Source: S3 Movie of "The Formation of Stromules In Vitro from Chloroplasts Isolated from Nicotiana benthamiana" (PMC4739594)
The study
The authors isolate intact chloroplasts from leaves, settle them on a poly-L-lysine-coated coverslip in a perfusion chamber, add fractions of leaf extract or control solutions, and follow chloroplast shape by confocal microscopy. Their interest is in stromules, stroma-containing tubules that extend from the main plastid body and have mostly been studied in living tissue.

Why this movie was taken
It follows chloroplasts treated with concentrated plant extract (the fraction above 100 kDa), to watch stromules in the reaction buffer, outside the cell. The plants express NRIP1-Cerulean, a stromal marker, shown in grey; chlorophyll autofluorescence, marking thylakoids, is red; this is a single merged view. The paper mentions a thylakoid released from a broken plastid in this movie, without saying which object it is. The printed clock (min:s) runs from 00:00 to 10:22, that is about 2 s per frame. When the extract was added relative to 00:00 is not stated. Scale bar 10 µm.

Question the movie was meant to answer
Do stromules on isolated chloroplasts change in shape, length or position over about 10 minutes, or stay the same, and how do they relate to neighbouring objects?

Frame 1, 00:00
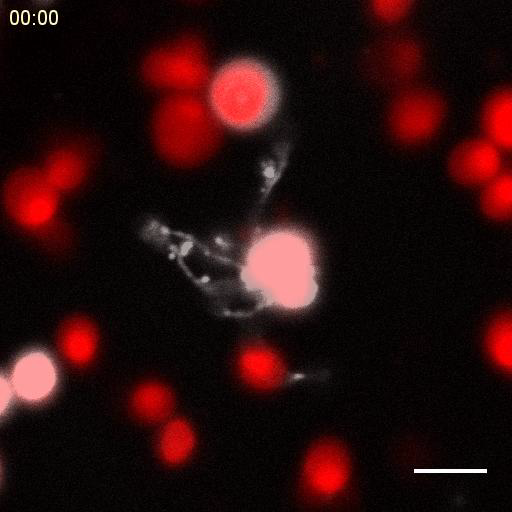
These are chloroplasts taken out of their leaf cells. In each intact one, a double envelope encloses the thylakoids, seen by chlorophyll fluorescence, and the soluble stroma, marked by NRIP1-Cerulean. Stromules are thin extensions of that envelope, filled with stroma and normally free of thylakoids. In living leaf cells they extend along microtubules with actin as anchor points (PMC5815851), and a stromule held by an ER contact retracts quickly when that contact breaks (PMC10726010). Here that organised cytoplasm is gone and only the concentrated extract, above 100 kDa, is supplied. The movie therefore asks whether stromules keep moving outside the cell or simply hold their shape.

Stromules are already present at clock zero, so their formation is not captured. The strongly labelled central plastid sends several tubules about 15 µm to one side, thin and bent, with bright beads that are probably local swellings filled with stroma. Another strand with a bright swelling lies between it and the stroma-rimmed plastid above; its blurred ends leave its parent uncertain. A short Cerulean-positive tip lies against the small plastid below, which shows little stromal signal of its own. A faint, defocused band links the central plastid to that region, so the tip is probably the far end of another of its stromules.

Many neighbours show chlorophyll almost alone. They may have lost stroma through a ruptured envelope, but weak expression or lying out of focus could look the same.

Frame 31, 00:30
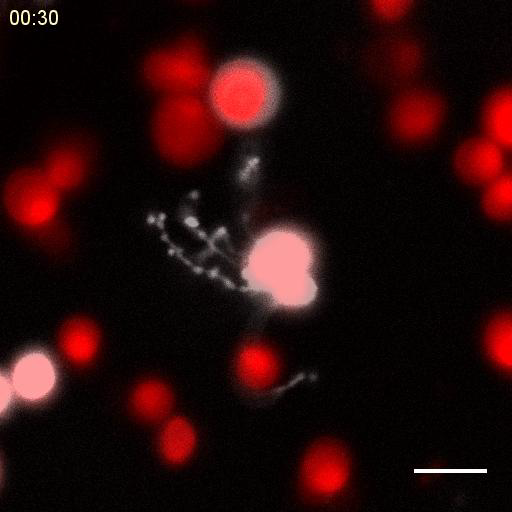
The stromules bend and swing freely while their plastid bodies stay put, which suggests flexible tubes anchored only at the base. The adhesive coverslip probably holds the bodies. On the central plastid, the long side tubules splay, cross and separate within seconds, yet their farthest beads stay roughly 15 µm out, so there is no clear net growth or retraction. Because neighbouring stromules move without a shared direction from moment to moment, thermal motion explains the fast swinging better than uniform flow; a slow current or forces from the extract remain possible.

The lowest side tubule is also turning into a string of pearls without losing reach. Its arc carries a few beads on smooth stretches at 00:16, but by 00:30 seven beads sit about 2–3 µm apart along a path of roughly 17 µm. That regular spacing is what pearling of a membrane tube would give, with rising envelope tension as one possible cause; part of the difference could be focus.

The upper strand's parent is now clearer: around 00:16 it runs down to the central plastid. The tip beside the small plastid swings too, and at 00:30 a faint, defocused arc can be followed from it around that plastid back to the central one. This supports a single long stromule lying mostly above or below the focal plane.

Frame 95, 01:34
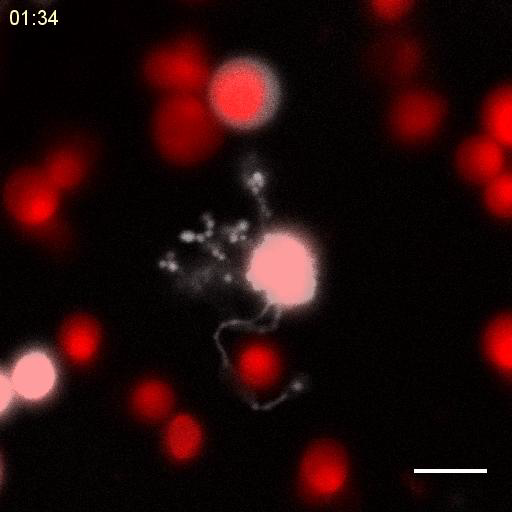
The long stromule from the central plastid comes into view around the small plastid. At 01:24 it still forms a faint arc there, and at 01:34 a tubule can be followed from the central plastid's lower side, around the small plastid, to its beaded tip, roughly 25 µm in all. The same arc was already there, defocused, at 00:30, so the tubule most likely swung into the focal plane instead of growing. It has a smooth shaft and appears paired or looped near its base. Its curve around the small plastid could reflect a steric obstacle or adhesion; touching in this plane does not show a membrane link.

The upper beaded strand is clearly rooted on the central plastid. Its tip reaches about 10 µm, toward the stroma-rimmed plastid, around 00:52–01:02, then falls back without visibly joining it. The side tubules fold into shifting bead clusters and partly defocus, and reach about 12 µm for most of this minute against 15 µm before. Folding and tilting could explain that, so it need not mean retraction.

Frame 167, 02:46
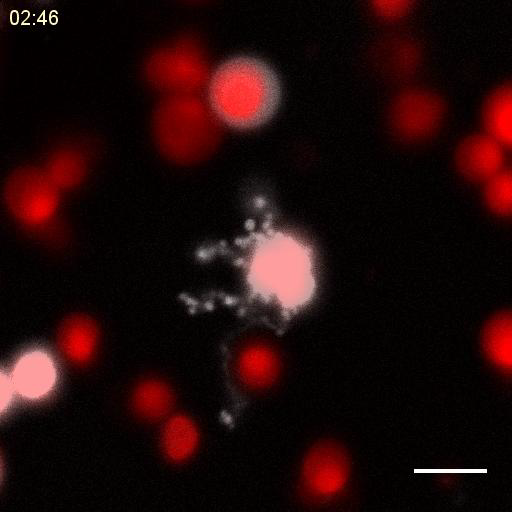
The long stromule unwraps from the small plastid below, which argues against a firm attachment along its curve or at its tip. At 02:10 it still bows widely around that plastid, with a path of about 26 µm, then its tip swings back, and by 02:34 it hangs beyond the near side. This looks like a flexible tether exploring the fluid. Its apparent 18–22 µm at 02:46 is probably partly defocus, since much of the shaft is faint.

The other stromules draw in toward the body during this minute. The side tubules, which reached about 12 µm at 01:34, gather into a tight tangle at 01:58 and reach about 9 µm. By 02:34 they separate into two beaded arms, so they were entangled or overlapping, not fused into one mass, but the reach stays at 9–10 µm. The upper strand pulls in over roughly ten seconds around 02:10, from about 9 µm to 5–6 µm, and its beads cluster near the body. Several tubules shortening together, with many beads now crowding the surface, favours retraction or coiling, perhaps from membrane tension or the easing of a drag that had stretched them; folding out of the plane could still account for part of it. The neighbouring bodies shift by about a micrometre at most, so drifting plastids are not pulling the tubules.

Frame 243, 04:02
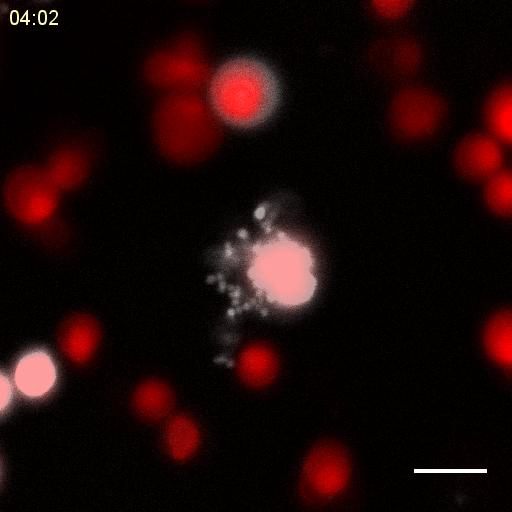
The stromules now look truly shorter, not just tilted out of view. The long one still traces nearly 20 µm at 03:12. At 03:24 it can be followed almost continuously from the central plastid's lower side, over the small plastid, to a beaded tip beside it, and that path is only about 14–15 µm, against roughly 25 µm at 01:34. The tubule has also become brighter along its length, by about half, while the stroma of the stroma-rimmed plastid slowly fades. A similar stromal content packed into a shorter tube would look like this, although a shaft lying flatter in the plane would brighten too. The formerly smooth shaft is kinked and beaded, so membrane tension may be drawing the tubule into swellings, or back toward its base.

The tip then stays beside the small plastid until 04:02; loose adhesion is possible, but so is chance proximity.

The side arms collapse between 03:00 and 03:12 into beads that shift but remain within about 5–6 µm of the body for most of this interval. They probably remain tethered by necks too thin to resolve, although pinching off into vesicles cannot be excluded. The bodies hardly move, and no new stromule appears on the stroma-rimmed plastid.

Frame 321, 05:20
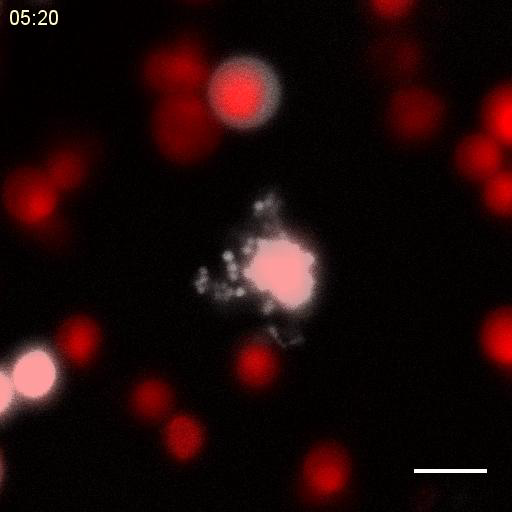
The stromules stay attached and flexible, but remain shortened and beaded. Between 04:16 and 04:40 the long stromule can again be followed from the central plastid's lower side to its tip beside the small plastid, about 12–14 µm. That is close to the 15 µm at 03:24, so the shortening has probably slowed, although hidden folds limit the measurement.

The tip lingers there until about 04:54, while slack in the shaft bends into a loop. By 05:08 it is gone from that side, and the visible strand lies between the two plastids. Any adhesion was therefore weak and reversible, as expected for a thermally driven tether. Its shorter reach at 05:20 could be folding or defocus.

At 04:54 the side beads line up in a curved chain leading back to the body, and the upper beads form a similar chain. This favours swellings joined by narrow necks over free vesicles, consistent with tension-driven pearling. The plastid bodies stay put.

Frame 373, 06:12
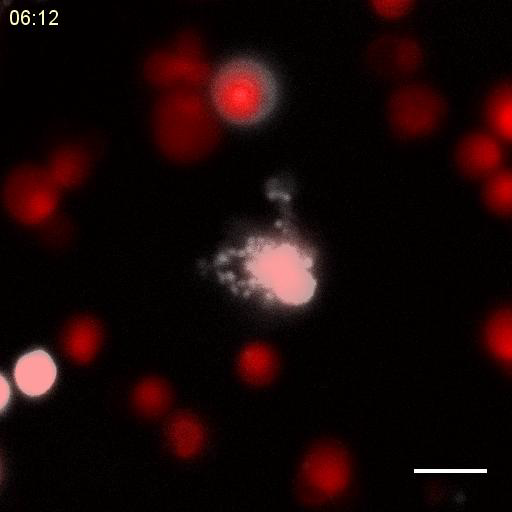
The stromules keep rearranging without clear net growth or further loss, so the early shortening appears to have given way to a beaded, flexible state. The long stromule still exists: around 05:46 a beaded strand again reaches the small plastid below, so its short reach at 05:20 was at least partly folding or defocus. By 06:04 only a haze remains there. Its absence at 06:12 cannot be read as retraction, because the focal plane shifted just beforehand, sharpening the edges of the bright plastids across the field.

The upper stromule's beads cluster, spread into a short branched-looking chain by 06:04, then line up on a faint stalk at 06:12. That supports swellings linked by narrow necks, while its slightly longer reach may reflect the new plane. The side beads still lie within about 6–7 µm of the body. The new plane also shows the central plastid's uneven surface: one end is smoothly rounded, while beads crowd the opposite side, probably where stromules are rooted or folded against the envelope.

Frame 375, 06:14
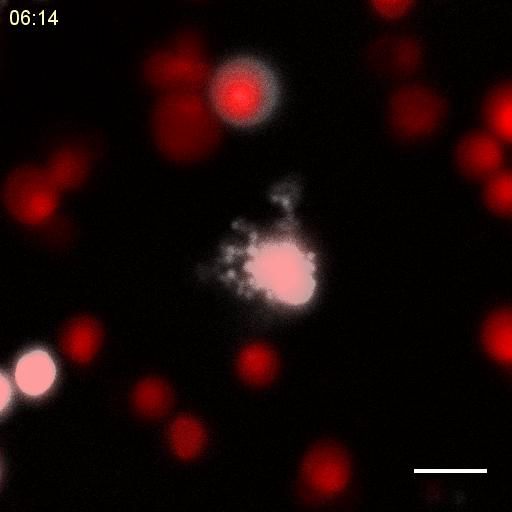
The stromules do not measurably lengthen or shorten over these two seconds. They only reshuffle, as thermally driven, flexible tubes would. A short curved chain of beads now stands out above the side cluster, about 4–5 µm from the central plastid's body. It probably swung or came into focus there, since growth and beading this fast, in the same step as a focus change, is less likely. The other side beads shift but stay within about 6 µm, and the upper stromule keeps its beaded tip and faint stalk, consistent with continued tethering.

The focal plane is still moving slightly: one chlorophyll-only plastid gains a crisp edge while the halo around the strongly labelled plastid beside the group broadens, so neither is swelling or leaking stroma. Small bumps also appear along the central plastid's far flank, so beads are less confined to one side than the last note suggested. The long stromule remains unseen near the small plastid below, which does not establish its loss.

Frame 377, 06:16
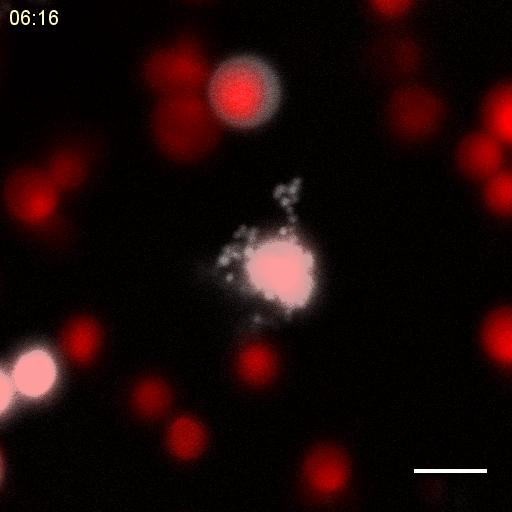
The central plastid's stromules are still tethered, beaded tubes, and over these two seconds they change arrangement but not length. The upper stromule now resolves into a small forked or folded cluster of beads on a stalk that is itself a row of beads leading back to the body. Its tip stays about 8–9 µm out, so the sharper detail probably comes from the focal plane, which is still shifting, and not from new pearling. This strengthens the case for stroma-filled swellings joined by necks too thin to resolve.

The side beads gather nearer the upper stromule, while the lower ones fade, most likely out of focus. A faint bead appears between the central plastid and the small one below. It could belong to the long stromule, though no shaft links it to either body.

Bumps now also roughen the end of the central plastid described as smooth at 06:12, so beads or folded tubules lie around most of its envelope. The apparent broadening of neighbouring plastids fits refocusing better than swelling.

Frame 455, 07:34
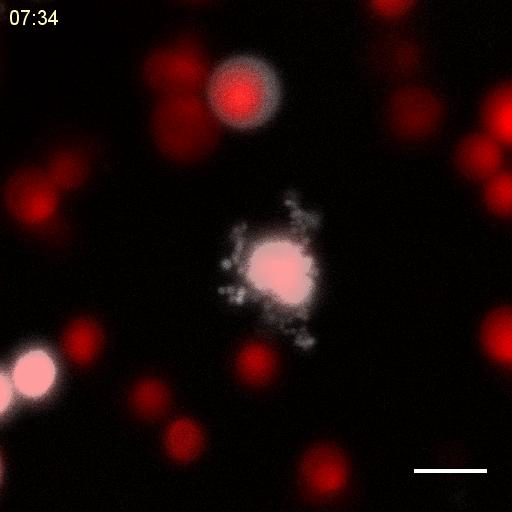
The stromules stay tethered to the central plastid but keep swinging as compact bead chains, with no clear new outgrowth. The focal plane dips once more and returns to its earlier level by 06:22, so lengths after this can be compared with those before 06:12. The folded cluster at the upper stromule's tip opens from 06:56, and by 07:20 two short beaded arms diverge near the body. This could be a branched stromule, an unfolding loop or two tubules that had been lying together. Its reach falls from about 8 µm to 6–7 µm, while the whole cluster swings by some 10–15° toward the flank away from the side stromules.

The side beads fan out to 6–7 µm by 07:08, then by 07:34 lie within about 4 µm as an arc and a separate cluster. Folding or tilting explains this as well as retraction.

A looped bead cluster appears below the central plastid by 07:08 and persists, about 5 µm out and not wrapped around the small plastid. It is probably the long stromule, now beaded and coiled, which would mean further compaction from 12–14 µm; a different tubule coming into focus is possible. The plastid bodies barely move. The stroma-rimmed plastid still extends no stromule that this plane shows; why it does not, under the same extract, is open.

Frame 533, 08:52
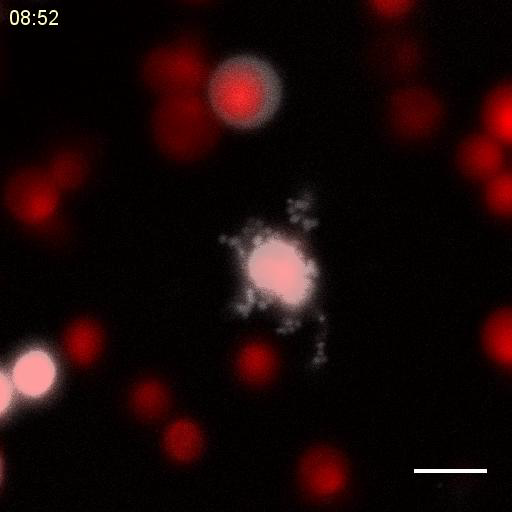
The stromules keep unfolding and refolding without net retraction, as beaded tubes on a fluctuating tether would. The coil below the central plastid opens by 07:48 into a chain reaching about 8 µm, gathers closer around 08:12–08:26, then hangs out again as a row of beads at 08:52. Its roughly 5 µm reach at 07:34, which I read as further compaction, was therefore largely folding or tilt. A separate cluster nearer the envelope could be a loop of the same stromule or a second tubule. The chain passes the small plastid without wrapping it, so renewed adhesion is not evident.

The upper stromule blurs at 07:48, spreads by 08:12, lines up as one strand by 08:40 and clusters again, still about 6 µm out. A visible gap often separates it from the body, but free vesicles of this size would probably have diffused away within this minute. Thin, unresolved necks thus remain the better explanation. The plastid bodies stay put.

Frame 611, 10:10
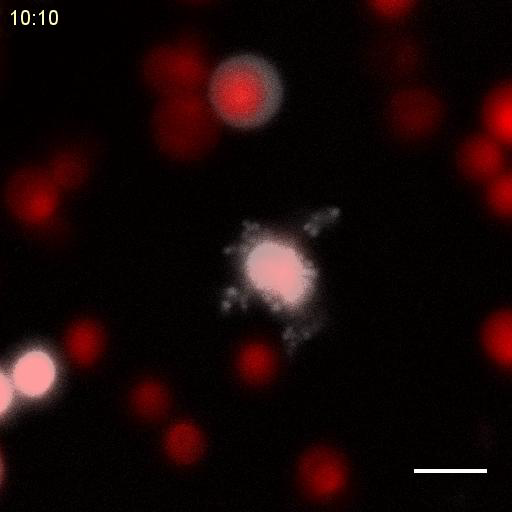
The stromules keep their reach while changing direction, as expected of flexible tubes held at the base. The upper stromule pivots by roughly 20° around the central plastid, yet its tip stays about 7 µm from the body. This continues a slow swing that has carried it some 40° since 05:20, toward the flank away from the side stromules, while the lower stromule has turned toward that same flank from below. The two move in opposite angular senses, so the plastid is not simply rotating. A relaxing current, recoil of tubules that had been stretched to one side, or roots sliding along the envelope could each do this; pure jitter about a fixed direction would not.

At 09:44 and 09:56 a row of beads leads inward from the upper tip, so the gap at 10:10 probably hides a thin or defocused neck. Its continued restriction to one sector argues further against free vesicles.

The lower stromule still reaches about 8 µm at 09:32, as a nearly continuous bead chain, then folds into a hazy cluster about 5–6 µm out by 10:10. The same folding reversed earlier, so this is weak evidence for retraction. The cluster comes close to the small plastid without visibly joining it.

The lower side beads spread and regroup near the envelope. The stroma-rimmed plastid remains without a visible stromule. The movie cannot separate the extract's contribution to the stromules' persistence from that of membrane mechanics.

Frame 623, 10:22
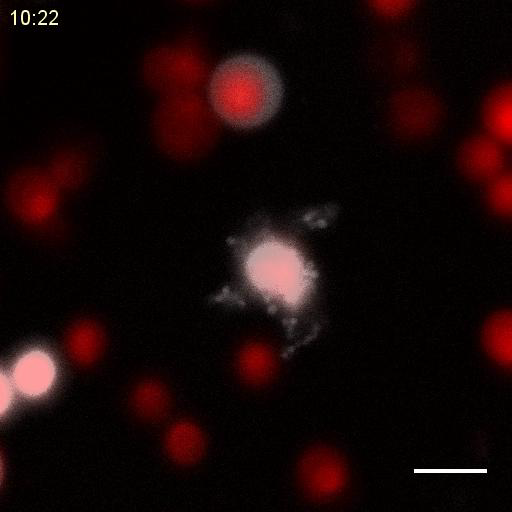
The stromules end the movie as anchored, beaded tubes that keep changing shape without net growth. The lower stromule's hazy cluster at 10:10 opens over about 12 s into a bead chain reaching roughly 6.5 µm, so its shorter reach then was folding or defocus. It now resolves as two strands, one arcing from the central plastid's flank, consistent with a loop, a branch or two overlapping tubules. Its tip comes within about 1 µm of the small plastid without a visible join. That body shows almost only chlorophyll, so it could be the released thylakoid the paper mentions, but several neighbours look alike.

The side beads draw out into a pointed chain about 5–6 µm long while the upper stromule's beads regroup in place, as expected of independently fluctuating tethers. Over ten minutes, then, stromules persist without a cytoskeleton-organised cytoplasm, but shorten early and become more beaded, and they touch neighbours only transiently. They also lose their one-sided layout: at the start their signal was centred about 8 µm to one side of the plastid, and now it is spread nearly evenly around it. Without an untreated control here, the extract's role remains open.

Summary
Stromules are tubes of plastid envelope filled with stroma, reported here by NRIP1-Cerulean. In leaf cells they extend along microtubules with actin as anchor points (PMC5815851), and ER contacts can hold them out (PMC10726010). On these isolated chloroplasts, only the central plastid clearly bears them, and they already exist at 00:00, so their formation is not seen. Early on they are long: side tubules reach about 15 µm, and one stromule, partly defocused from the start, can be followed for roughly 25 µm around a small neighbour at 01:34. They bend and swing independently while the plastid bodies stay put, as expected of flexible tethers moved by thermal fluctuations.

Beading comes first. By 00:30 one side tubule carries beads every 2–3 µm while still at full reach. Shortening follows: the side stromules fall to about 9 µm by 01:58 and 5 µm by 03:12, the upper one from 9 to 5–6 µm around 02:10, and the long one from about 26 to 14 µm between 02:10 and 03:24. Membrane tension driving pearling is a plausible cause, not a demonstrated one. After about 05:00 all fold, unfold and swing with reaches mostly of 4–9 µm and no clear new outgrowth. Beads repeatedly line up in chains leading to the body, so most are probably still joined by thin necks.

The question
The movie answers partly. Stromules clearly change shape, position and reach: compare the long tubules at 00:00 with the bead chains at 02:46 and the short clusters at 10:22. The focus shift near 06:12 lasts only about 12 s and comes after the shortening, so it does not explain it; folding in depth still leaves true length uncertain. Stromules persist, most of them apparently attached, to the end. Their layout also changes slowly, from extending mainly to one side to lying nearly evenly around the plastid.

The long stromule wraps the small plastid (01:34), unwraps (02:34) and lingers beside it (03:24–04:54); no membrane join is visible. That body may be the released thylakoid, but this is unproven. With no control here, neither persistence nor shortening can be credited to the extract. Other work reports that clean chloroplast preparations rarely form stromules and that cell extract raises their number about 40-fold (PMC5815851), which concerns formation. In a companion movie with extract, chloroplasts form short beaded projections within minutes; with heat-inactivated extract, plastids show at most small bumps and round up over 20 min.

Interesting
1. A side tubule beads at regular spacing before it shortens, and the beads do not visibly revert. This could be pearling from rising tension or osmotic change, or damage from illumination; Cerulean in the stroma-rimmed plastid dims by about a third, so the light dose is not negligible. I am confident of the beading, not its cause. Vary osmolarity and laser dose, without extract as well, and image in 3D.

2. The stromules start out extended mainly to one side and end spread around the plastid; the upper and lower ones swing in opposite senses toward the initially empty flank. A current left from adding the extract may have stretched them and then died away, letting them recoil and coil up. Retraction by tension, or roots sliding in the envelope, could look similar. The redistribution is measured; the flow is a guess. Film tracer beads alongside, and restart the flow to see whether the tubules stretch again.

3. The stroma-rimmed plastid's thylakoids sit to one side of a round stromal compartment, and its rim looks wider by 10:22. It is not swelling in this plane: its outer diameter stays about 8 µm throughout, while the chlorophyll zone narrows from about 6.8 to 5.6 µm, probably because its edges fade under the laser. It still makes no visible stromule beside a plastid that carries many. A fully rounded envelope with no slack membrane could explain this, but only a few labelled plastids are visible. Score stromules before and after isolation with an envelope marker.

